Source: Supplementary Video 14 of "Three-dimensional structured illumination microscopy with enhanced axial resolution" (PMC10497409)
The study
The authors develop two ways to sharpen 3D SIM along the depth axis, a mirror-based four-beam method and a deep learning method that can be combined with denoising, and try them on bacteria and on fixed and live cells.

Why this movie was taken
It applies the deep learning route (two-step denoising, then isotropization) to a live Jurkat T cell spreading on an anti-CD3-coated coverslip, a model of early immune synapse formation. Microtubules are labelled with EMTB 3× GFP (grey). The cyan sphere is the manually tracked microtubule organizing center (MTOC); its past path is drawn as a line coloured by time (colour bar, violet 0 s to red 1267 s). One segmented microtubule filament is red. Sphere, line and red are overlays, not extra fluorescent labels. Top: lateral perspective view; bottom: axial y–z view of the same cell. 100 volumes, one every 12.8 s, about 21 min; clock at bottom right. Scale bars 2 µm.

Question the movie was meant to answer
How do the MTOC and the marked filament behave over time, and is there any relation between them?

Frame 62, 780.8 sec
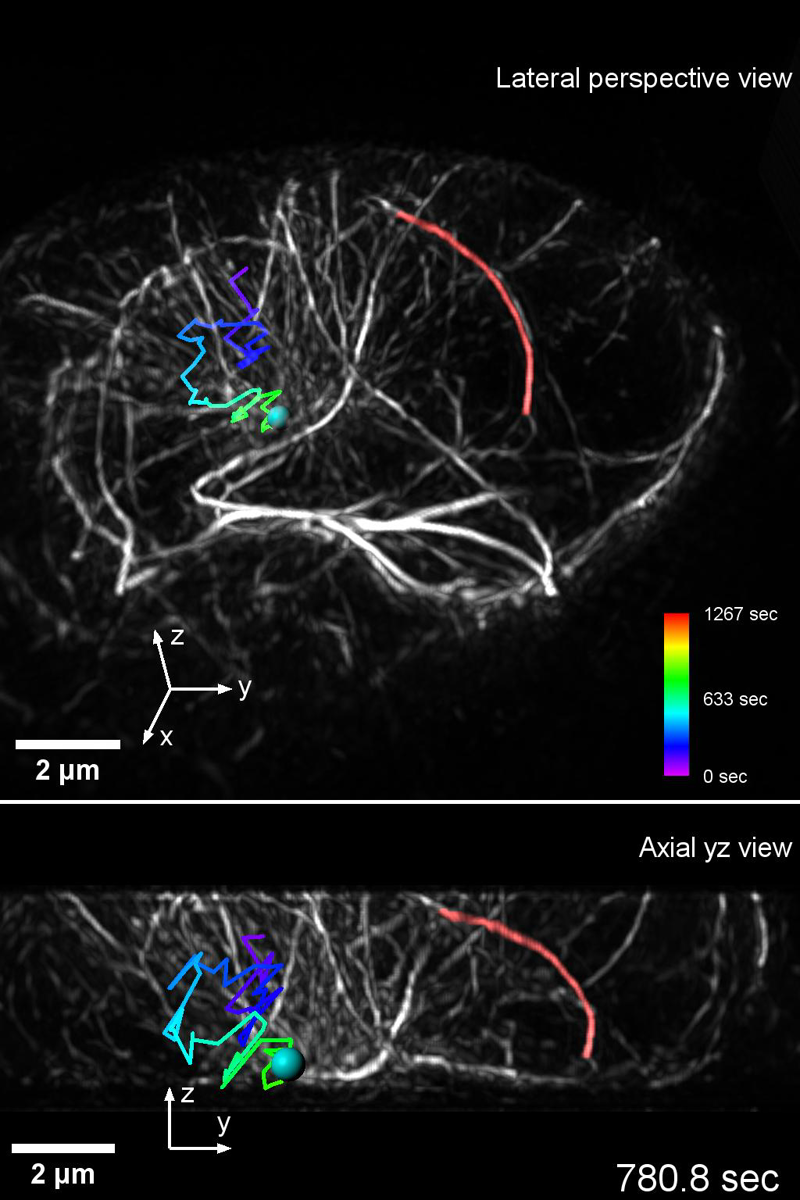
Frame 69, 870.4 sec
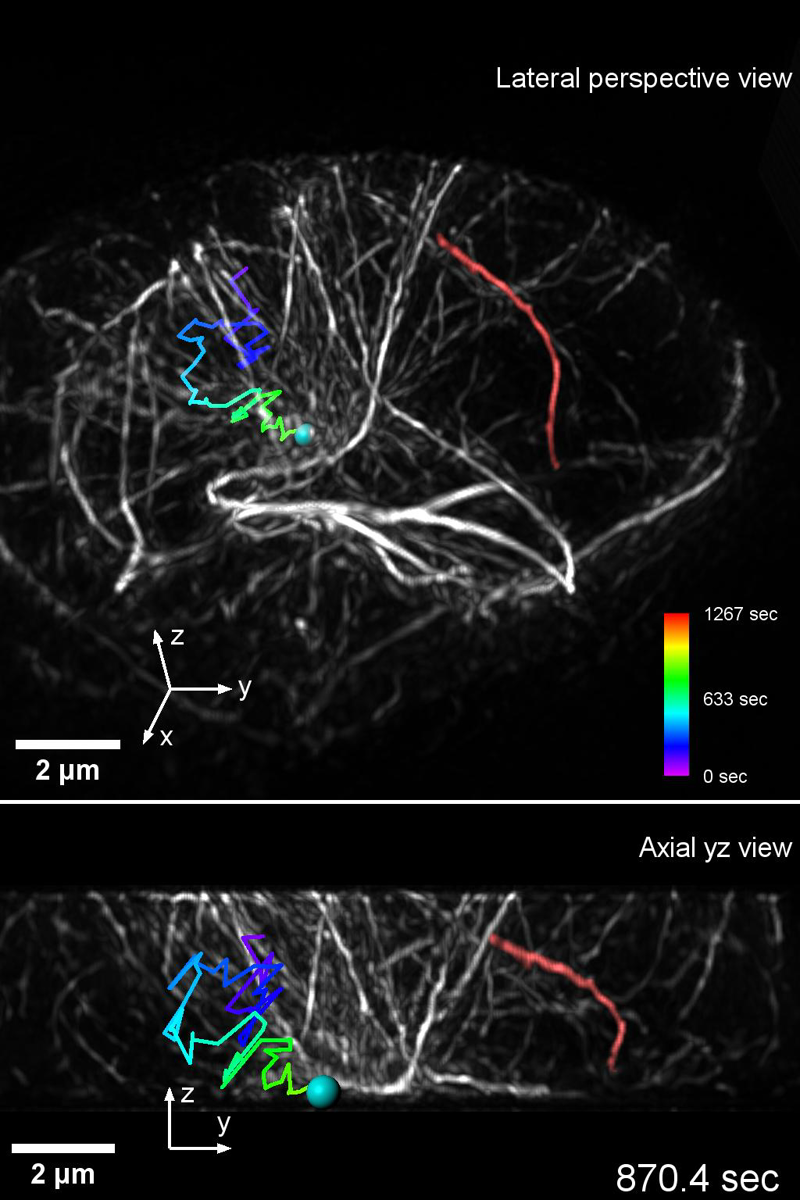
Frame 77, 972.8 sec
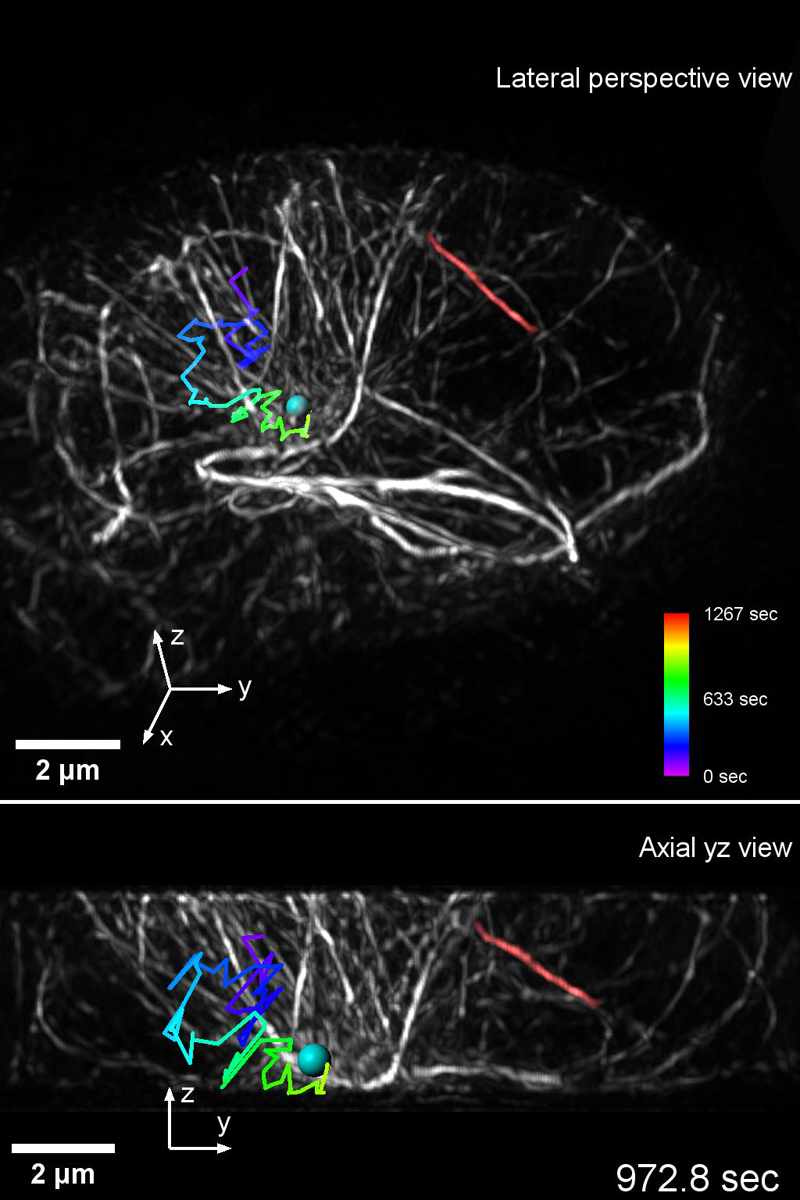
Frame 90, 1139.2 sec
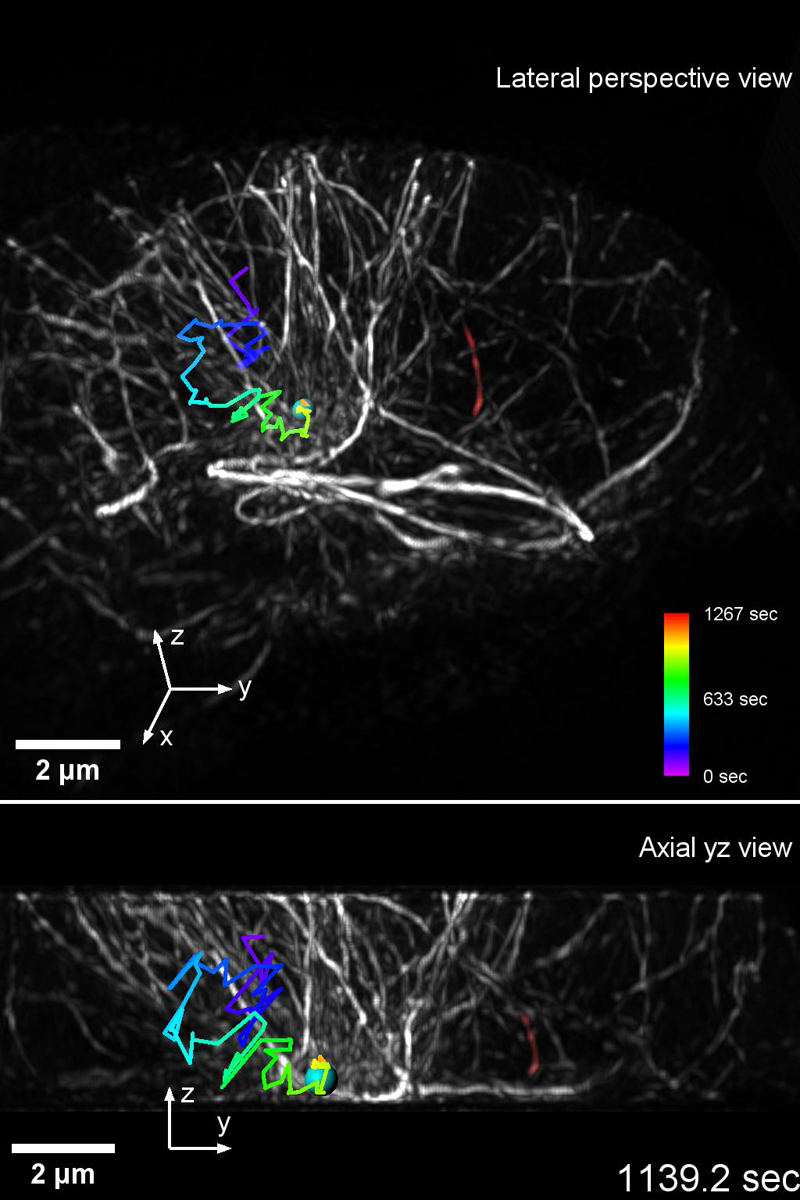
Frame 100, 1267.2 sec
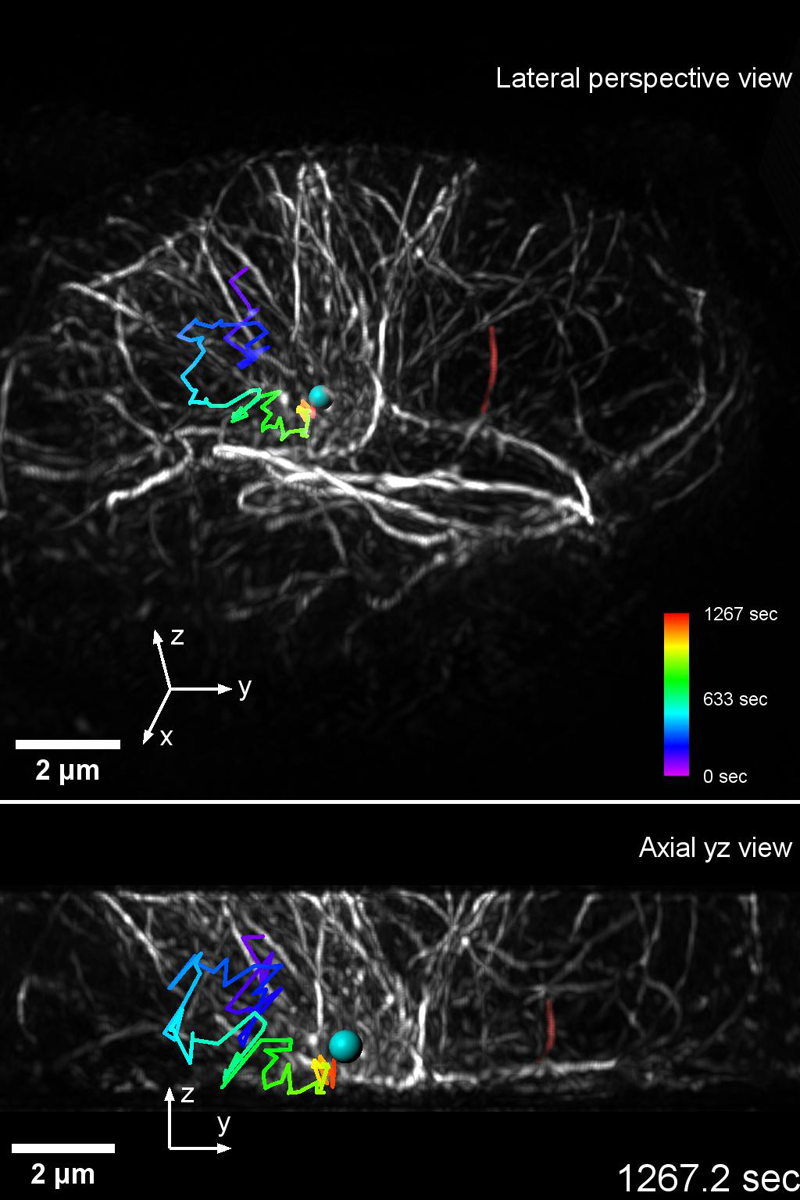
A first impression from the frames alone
A small, tightly curved microtubule loop persists beside the basal bundles. Seen: a fine oval loop roughly 1–1.5 µm across hangs from the basal bundle. It is clear by about 896–934 s and keeps nearly the same place and shape to the end, while neighbouring fine strands change. The notes do not mention it. Established: microtubules resist such tight bending, so a lasting loop needs constraint, crosslinking or lattice change. Inference: it may be a buckled strand trapped at both ends, a curled end of the former bundle loop, or filaments wrapped around an organelle. A projection of two crossing arcs is possible.

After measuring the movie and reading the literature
Tightly bent microtubule strand beside basal bundles
In one spreading T cell, a thin microtubule strand bows away from a bundle and remains as a C-shaped arc about 2 micrometres across for some ten minutes, although what holds it there is untested.

First, the limits. This is one loop in one cell (1 of 2 filmed). The decisive tests, raw volumes and a marked single strand, cannot be run on rendered videos. The most relevant T-cell paper could not be opened.

A Jurkat cell spreading on anti-CD3 draws its microtubule bundles inward and down while the MTOC descends. The first reader saw a small oval loop beside the thick basal bundles from frame 71 and proposed a trapped buckle, a leftover of the former bundle, an organelle wrap or two crossing strands.

The loop is there. Supplementary Video 15 shows the same cell from another angle and contains the same curve, traced in 13 of 13 chosen frames. A chance crossing is therefore unlikely, though not excluded. That view shows an open C with both ends at the bundle; the closed oval depends partly on viewing direction. Because both videos come from the same processed volume, this does not test for a reconstruction artefact.

Its history is informative. At frames 20-50 two parallel strands turn this corner. From about 50-58 one bows out below its partner while a limb still runs toward the MTOC side. After about frame 70 that limb can no longer be followed and the arc remains. So the loop did not start at 71, and the strand was already curved. The strands cross in projection, so identity through the corner is not certain. I favour a leftover strand of the old bundle (about 60%); what holds its ends is untested.

In projection the arc is 2.1-2.9 um long. Its tightest radius is 0.54-0.87 um in 5 earlier frames and 0.31-0.49 um in 8 later ones. That suggests tightening, but the series is not monotonic, endpoints were hand-seeded, tilt is uncorrected and scale may be off 10-25%.

Stability is mixed. Template correlation averages 0.70, against 0.81 for the main bundle, 0.51 for fine neighbours and 0.29 for random places. Yet 52.5% of brightness-matched tiles do as well, the fine neighbours are dimmer, and the match drops to 0.54 by frame 100. The loop lasts, but is not exceptionally stable.

The paper reports buckling in general and shows the paired strands unmarked at 653 s in Fig. 6g1; nothing read or viewed there describes this loop. The nearest paper opened shows bends at pinning points, with an example that relaxes in about 25 s. What remains new is the ten-minute duration and apparent origin, in a single cell.

Verdict: a real, slightly misdated feature with a plausible, mostly ordinary origin.

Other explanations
1. Two or more filaments that overlap in projection (about 15%). For: both views are projections, closure depends on angle, and strands cross at the corner. Against: the curved part is one continuous ridge in both camera views, traced in 13 of 13 chosen frames.
2. Strand round an organelle or vesicle (about 12%). For: lasting small oval. Against: nothing labelled; the paired-strand history makes it unnecessary. Not excluded.
3. New buckling of a trapped filament (about 10%). For: the paper reports buckling, and the arc bows out between two ends. Against: the strand already turned this corner before bowing. Bowing under compression may still have added to the bend.
4. Reconstruction or deep-learning artefact (about 3%). For: the paper reports ringing and mismatched-training artefacts, and no raw image of this region and time is shown. Against: it moves with the bundle and has a traceable history. The second view is rendered from the same processed volume, so it does not test this rival.

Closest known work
PMC4790857 (passages opened; Kent 2016), the nearest paper opened: microtubules in LLC-PK1 cells bend by transport toward pinning points. Same: micron-scale bends between pinned places, made by active forces. Differs: an example bend formed and relaxed in about 25 s; this arc lasts about ten minutes, to the end of recording. Left as new: only that duration and the apparent paired-bundle origin, in one T cell.
PMC10497409 (source, opened): same cell; buckling reported, this loop not.
PMC11697242 (passages opened; 2024): bent microtubules are widespread in fibroblasts; static averages, no lasting loop.
PMC8966475 (passages opened; 2022): cites Rey-Suarez 2021 for actomyosin regulating microtubule curvature. That T-cell study, PMC8684730, is probably closest but was not in the open collection, so it could already report such loops.
PMC2704150: not in the open collection.
Abstracts only: PMC3708132 (stable detyrosinated arrays in T cells), PMC6194603 and PMC5860797 (platelet and proplatelet microtubule rings).

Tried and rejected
Exceptional stability: rejected, 52.5% of 80 brightness-matched tiles are at least as stable.
Full camera recovery from axis icons: rejected, the icons are schematic (all six arrows about 62 px long). Sphere tracks leave one angle free and show scale ratios of 0.75 and 0.90, so sizes are projected only.
Planarity and closure in 3D: not completed; landmarks were displayed, not fitted.
Depth in the axial panel: not measured; the panel looked too crowded to isolate the loop.
Steady tightening: not established (non-monotonic, hand-seeded).

